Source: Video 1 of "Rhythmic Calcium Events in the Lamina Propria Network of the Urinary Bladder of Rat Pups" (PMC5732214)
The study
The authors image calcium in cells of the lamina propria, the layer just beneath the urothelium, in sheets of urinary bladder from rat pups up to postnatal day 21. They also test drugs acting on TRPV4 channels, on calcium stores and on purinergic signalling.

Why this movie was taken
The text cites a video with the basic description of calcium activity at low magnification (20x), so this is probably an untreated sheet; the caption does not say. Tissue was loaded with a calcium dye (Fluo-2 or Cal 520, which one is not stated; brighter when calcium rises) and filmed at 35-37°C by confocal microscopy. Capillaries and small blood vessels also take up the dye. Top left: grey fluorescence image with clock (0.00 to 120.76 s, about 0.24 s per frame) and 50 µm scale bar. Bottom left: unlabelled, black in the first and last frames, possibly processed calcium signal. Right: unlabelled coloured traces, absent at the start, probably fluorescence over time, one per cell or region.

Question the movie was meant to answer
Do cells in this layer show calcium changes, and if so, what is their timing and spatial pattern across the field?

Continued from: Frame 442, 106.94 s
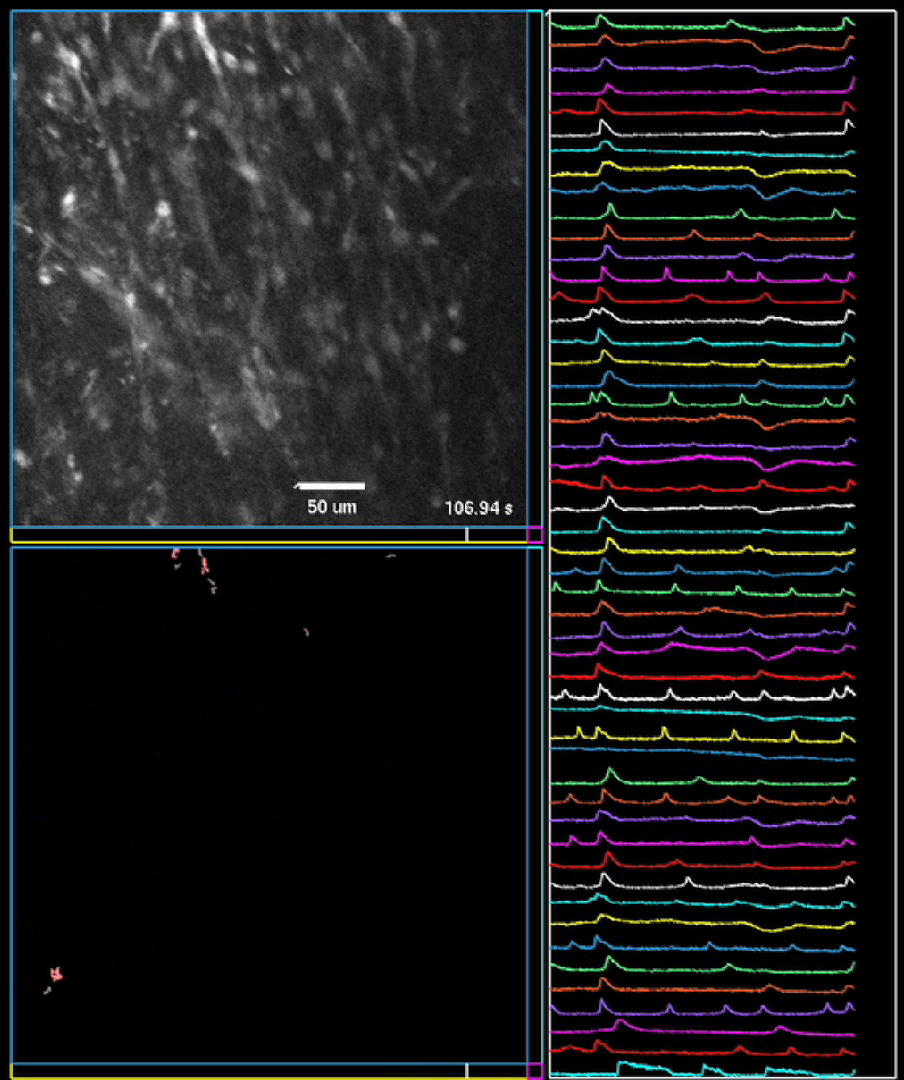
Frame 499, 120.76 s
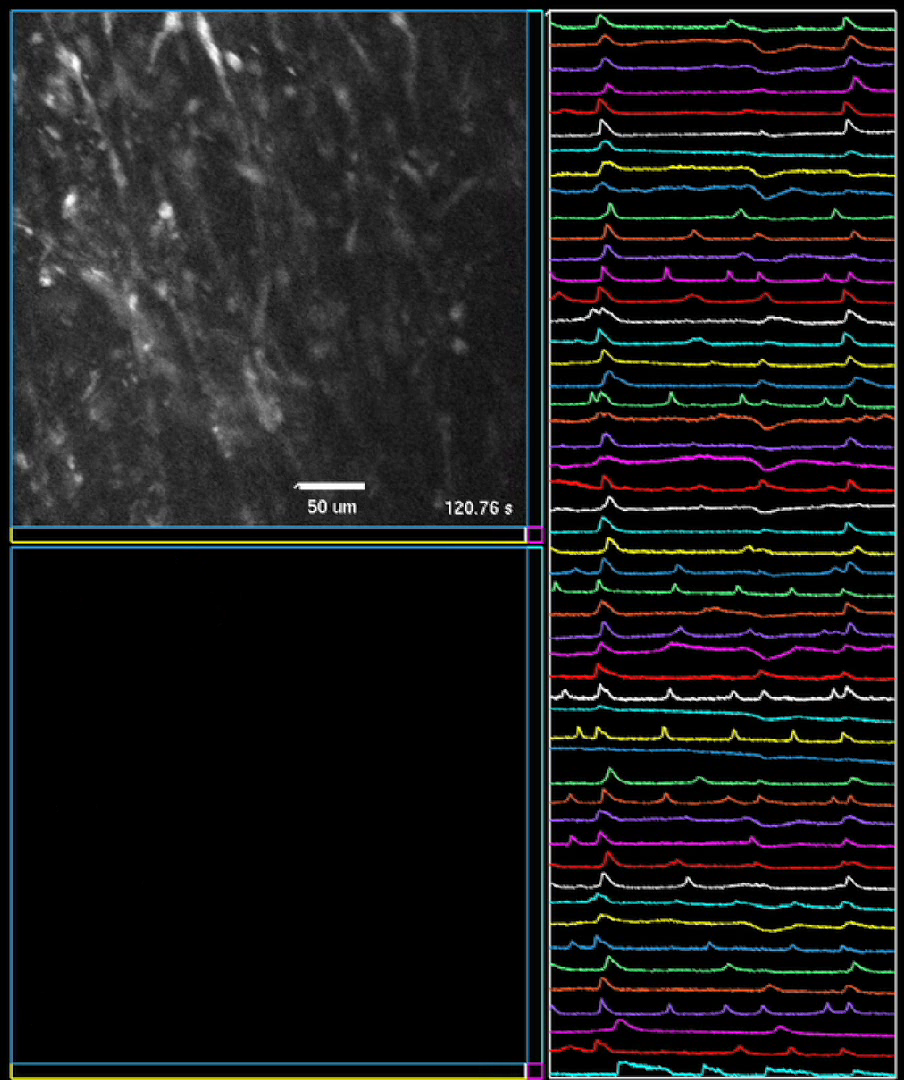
The lamina propria finishes its third shared calcium event and falls largely quiet again. A late group of cells peaks at about 106-108 s, some seconds after the main group, then calcium decays over several seconds; part of a mid-field strand stays active at 109.1 s. Several of these latecomers had also peaked late in the first event. Both waves ran from the rounded-body edge, and these cells lie far from it, so the repeated order mostly follows distance. It does not point to fixed ranks among cells, because the second wave, coming from the other side, reached several of them early. Nor does it separate ATP release from gap-junction spread. At least one cell that fired alone near 100 s did not clearly join, so recovery state may also limit recruitment.

The tissue slides most of the way back by about 112 s, as after the earlier waves. No group dips follow, which strengthens the case for real calcium rises; gentle climbs in a few previously dipping traces probably reflect focus drift. The edge structures that answered late before switch on once more at about 106 s, and one ripples about every 2-3 s almost to the end, while the rest is sparse from about 111 s. Regularly firing cells, with their usual 20-25 s intervals, would not be due again before recording ends.

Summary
The lamina propria in this sheet alternates between independent firing of single cells and calcium waves that cross the whole field. Before about 15 s, roughly ten of fifty measured cells or regions fired brief, asynchronous transients. At about 16-21 s a wave swept from the edge rich in rounded bodies to the far side, at roughly 65 µm/s, recruiting nearly all of them. After a lull, cells fired separately until about 67 s. A second, weaker wave at about 70-76 s ran the opposite way and faded before recruiting most cells at the rounded-body edge. A third, at about 102-107 s, again ran from that edge and recruited about four-fifths of the traces. Each time the tissue slid 2-4 µm toward the side the wave came from, then relaxed.

Individual transients probably reflect release from stores and clearance. The waves probably need released ATP or gap-junction coupling, and contractile cells in or beneath the layer probably shorten with them. The movie tests neither. No marker identifies the cells, so some active structures may be capillaries or smooth muscle.

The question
Yes: structures in this layer show spontaneous calcium changes, assuming no drug was given. Single transients last a few seconds (15.28 and 61.11 s frames), and some cells repeat at roughly 18-27 s. Shared events peak near 19, 74 and 104 s, without a steady beat. Activity is scattered between events and forms travelling waves during them, at about 60-70 µm/s and in either direction; this order survives correction for the tissue's movement. In guinea-pig lamina propria, interstitial cells also fired out of step spontaneously, and nerve stimulation brought them together (PMC3541194). Here the steady delay across the field favours cell-to-cell spread over one simultaneous nerve signal. Cell identity and the places where waves begin stay open, since each wave enters at an edge of the view.

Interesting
First, calcium waves and tissue pull reverse together. In the first and third events calcium rises at the entry edge just before the pull; in the second the pull begins before most calcium rises in view. Contraction probably travels with the wave, and stretch might help recruit cells ahead of it. Fairly sure of the link, not of cause. Blocking contraction, for example with a myosin inhibitor, would show whether the wave still spreads.

Second, a wave may reset cellular clocks. Several cells in mid-field that joined the second wave fired alone again only about 22-25 s later, while about five cells at the edge, not clearly recruited by it, fired at about 85 s, mostly 19-21 s after their last transients. Moderately likely, but few cycles. Timed local ATP pulses could test it.

Third, some cells do not follow the route. One is late in the first and second events despite their opposite directions, and a group of edge structures switches on seconds after each wave, and once without one, staying raised for many seconds with ripples about every 3 s in one of them. They may be a different cell type, perhaps vascular. Low confidence on identity; markers for pericytes, smooth muscle and interstitial cells would decide. Cells firing just before the first and third waves lie inside the field, away from the entry edge, so they are unlikely to start them.

